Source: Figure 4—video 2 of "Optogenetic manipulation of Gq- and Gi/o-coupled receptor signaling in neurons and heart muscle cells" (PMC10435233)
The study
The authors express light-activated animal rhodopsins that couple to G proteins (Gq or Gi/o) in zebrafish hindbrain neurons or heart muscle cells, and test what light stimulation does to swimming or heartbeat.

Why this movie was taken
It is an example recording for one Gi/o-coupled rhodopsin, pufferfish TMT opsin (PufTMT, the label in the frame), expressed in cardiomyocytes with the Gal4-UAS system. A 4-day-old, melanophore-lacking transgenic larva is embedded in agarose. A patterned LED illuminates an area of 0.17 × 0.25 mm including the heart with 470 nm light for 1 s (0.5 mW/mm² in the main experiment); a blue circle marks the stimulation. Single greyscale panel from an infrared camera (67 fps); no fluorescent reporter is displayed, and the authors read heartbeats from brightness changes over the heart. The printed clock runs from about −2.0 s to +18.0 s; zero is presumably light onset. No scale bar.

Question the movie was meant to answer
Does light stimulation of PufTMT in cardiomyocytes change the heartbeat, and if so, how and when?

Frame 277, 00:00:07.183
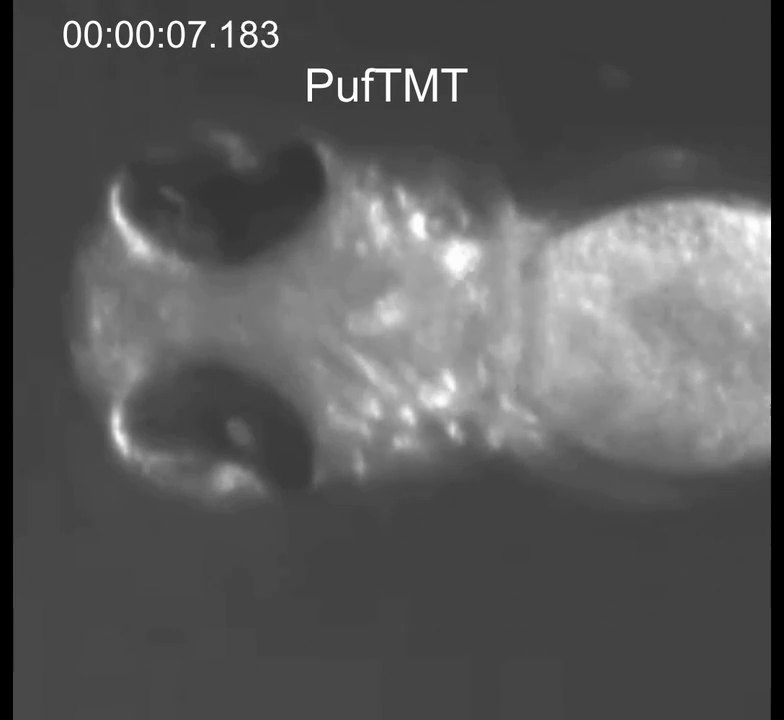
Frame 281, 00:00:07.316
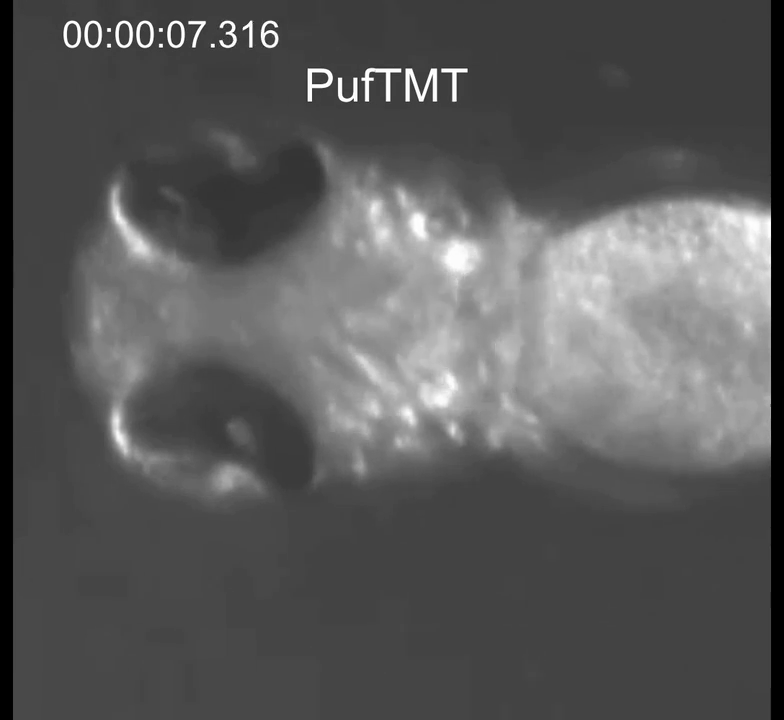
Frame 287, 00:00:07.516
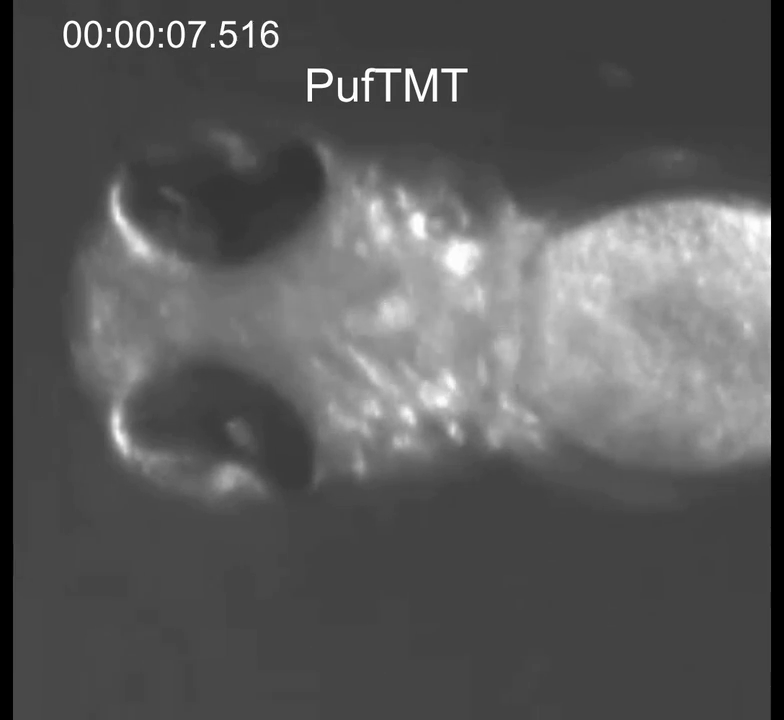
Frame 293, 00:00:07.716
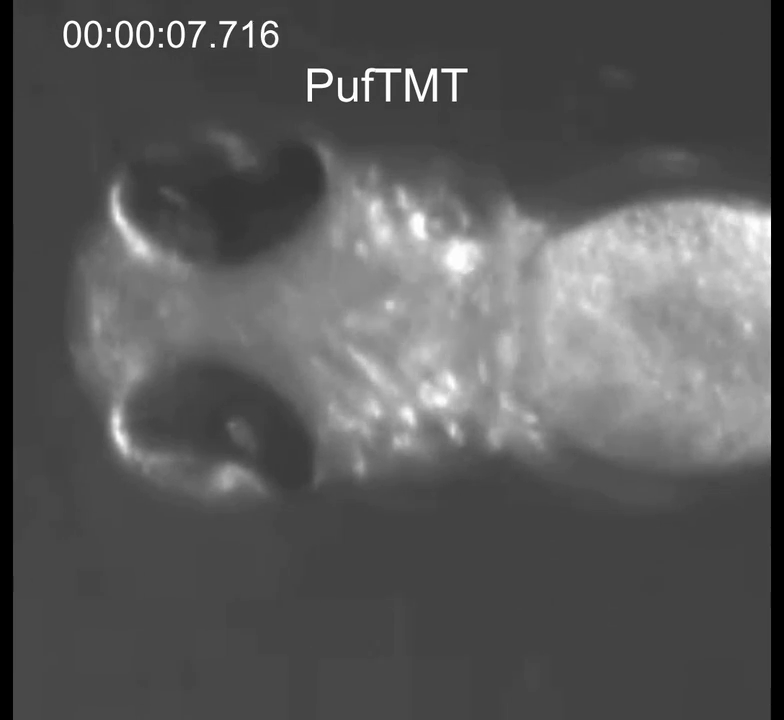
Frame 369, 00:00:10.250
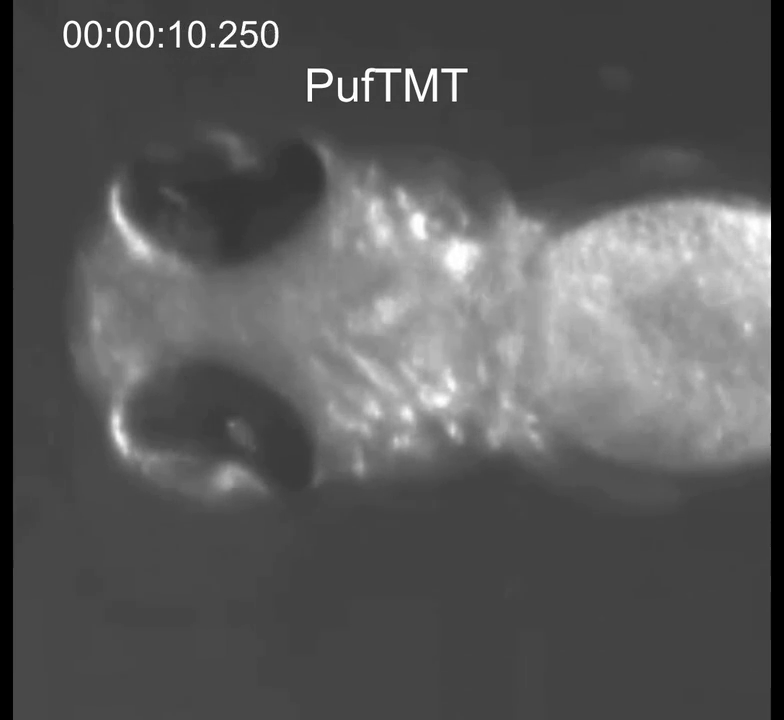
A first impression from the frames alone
Beating returns in clusters: runs of four and about eight beats separated by shrinking silences. The frames show arrest from about 0.65 s to 7.1 s, beats from 7.1 to 8.5 s, rest to 12.25 s, beats to about 15.1 s, rest to 17.8 s, then a new beat. Silences are about 6.5, 3.8 and 2.7 s. The background predicts a changed heartbeat but not clustered recovery. A smoothly decaying GIRK current alone should give one restart followed by gradual speeding. Stop-start cycling suggests a second, activity-dependent process (inference): pump current or calcium handling changed by beating, a bistable pacemaker near threshold, or reflex vagal input after circulation restarts. Three silences in one larva are a weak basis for a trend.

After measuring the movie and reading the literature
Heart restarts in bouts after light-triggered arrest
In one fish larva whose heart was stopped by one second of blue light, beating came back in short runs separated by shortening silences, a stop-start rhythm that the paper plots but does not discuss and that resembles the episodic firing of mouse pacemaker cells given a vagus-like drug.

Tests that would decide the cause, namely repeated PufTMT trials, opsin-free larvae followed for minutes, atropine, and pacemaker voltage, could not be run here. What follows rests on one trial.

This larva's heart, carrying the Gi/o opsin PufTMT, beat at about 4.3 Hz, stopped within about 0.7 s of blue light, then restarted and stopped again. Four beats came at 7.20-8.38 s, eight at 12.35-15.09 s, and another contraction at 17.9 s as the file ended; silences were 6.6, 4.0 and 2.8 s. The mid-heart signal in silence varied by under one grey level (SD) against a 16-level beat swing, and the head drifted no more than 0.25 pixel. The first reader's observation is right. Published Fig 4B, whose timing matches, adds that the third bout had only about three beats. Silences shorten in 3 of 3; bouts do not grow.

The interpretation, that a second beat-dependent process is needed, cannot be settled. Such a brake should slow beats before each stop. In bout 1 intervals rise from 0.35 to 0.46 s in three of three heart spots, but there are only three intervals. In bout 2 they do not rise if the long first interval is kept (p 0.54 and 0.76); they rise slightly, then level near 0.40 s, if it is dropped. The eight-beat bout was also followed by a shorter silence than the four-beat bout. So the brake is supported in 1 of 2 bouts, and chance or bistable switching of a pacemaker near threshold is at least as good. Exit block and vagal input stay open.

Bouts appear in 0 of 3 other movies with enough follow-up, all with other opsins. LamPP gave single contractions. In the MosOpn3 calcium movie single beats came at intervals falling from 6.2 to about 2.5 s, then steady beating, close to the smooth recovery the reader expected from fading inhibition. Both PufTMT panels of the toxin movie end at 6 s.

The paper plots the bouts but, in the passages found, does not describe them; its averages hide them. Supplements 3 and 4 and Fig 5 supplement 1 do not show them. The nearest paper opened, PMC7641277, reports episodic firing of wild-type mouse sinoatrial cells under carbachol, although wild-type whole hearts slowed stably under vagal stimulation. What remains new is one example in a whole larval fish heart after a single light pulse. I score it as a new case of a known kind, of modest interest.

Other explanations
Probabilities are rough judgements; 1 and 2 split the class above. 1. Noise-driven or bistable switching near threshold, no beat-dependent brake: 0.45. FOR, unordered bout lengths; bout 2 shows no slowing when all intervals are used; carbachol moves rabbit SAN cells between firing and dormancy (PMC13174630). AGAINST, slowing in bout 1. 2. Beat-dependent brake (pump current, calcium or sodium load, slow HCN gating): 0.2. FOR, long last interval in bout 1 in 3 of 3 spots. AGAINST, bout 2 slowing depends on dropping its first interval; the 8-beat bout was followed by a shorter silence than the 4-beat bout. 3. Exit block, pacemaker firing but muscle not following: 0.15. The movie cannot see the pacemaker. Fig 4 supplement 3 finds no significant AV-delay change after light (p=0.0758), though all plotted points appear to rise, in MosOpn3 larvae; this is AV, not pacemaker exit. 4. Reflex vagal input: 0.12. FOR, larger beats after rest could raise pressure. AGAINST, vagal control in most teleosts begins near hatching (abstract), which does not exclude it at 4 days. 5. Spontaneous bouts from mounting: 0.06. AGAINST, regular 10 s baseline (Fig 4B) and no arrest in sibling controls (Fig 4D). 6. Movement, splice, compression or focus artefact: under 0.02; excluded by drift, noise and eye-reference measures and by the independently plotted Fig 4B.

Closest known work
Nearest, opened in passages: PMC7641277 (Fenske 2020, mouse). Carbachol causes episodic firing with nonfiring states in wild-type and HCN4-FEA sinoatrial cells; in mutant hearts vagal stimulation gives pauses broken by short recoveries, while wild-type hearts slowed stably. Same: Gi/o inhibition and stop-start pacing. Differs: mouse, drug rather than one light pulse, single cells or mutant hearts; wild-type whole hearts did not do this, which is a point against direct transfer. Left as new: the pattern in a whole larval zebrafish heart after one light pulse, already plotted in Fig 4B. Also opened in passages: PMC13174630 (preprint; rabbit SAN cells, carbachol, dormancy and noise), PMC8721037 (Gi opsin LWO in mouse embryoid bodies, fast recovery, no bouts in passages read), PMC10435232 (companion, channel-opsin arrest in zebrafish, no bouts in passages read). Abstract only: PMC13200724, PMC5830425.

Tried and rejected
Went against my first reading: slowing within bouts was first reported as seen in both; with all intervals it fails in bout 2. The constant-period jitter test gave p of 0.001 or less for bout 1 and for bout 2 without its first interval, but it tests only timing error of one small size, so I do not rely on it. Whole-ROI brightness was too weak to time beats. After PTX, the 6-video 1 right panel has two clusters of fast fluctuations (frames 880-915, 985-1025), but component weights lie near fin and gills, so they are not counted. LamPP transients at frames 159 and 195 were not checked as beats. Filling time constants (1.43, 0.73, 0.39 s) do not separate mechanisms and depend on different window lengths. Searches for zebrafish burst beating and overdrive suppression found nothing closer.

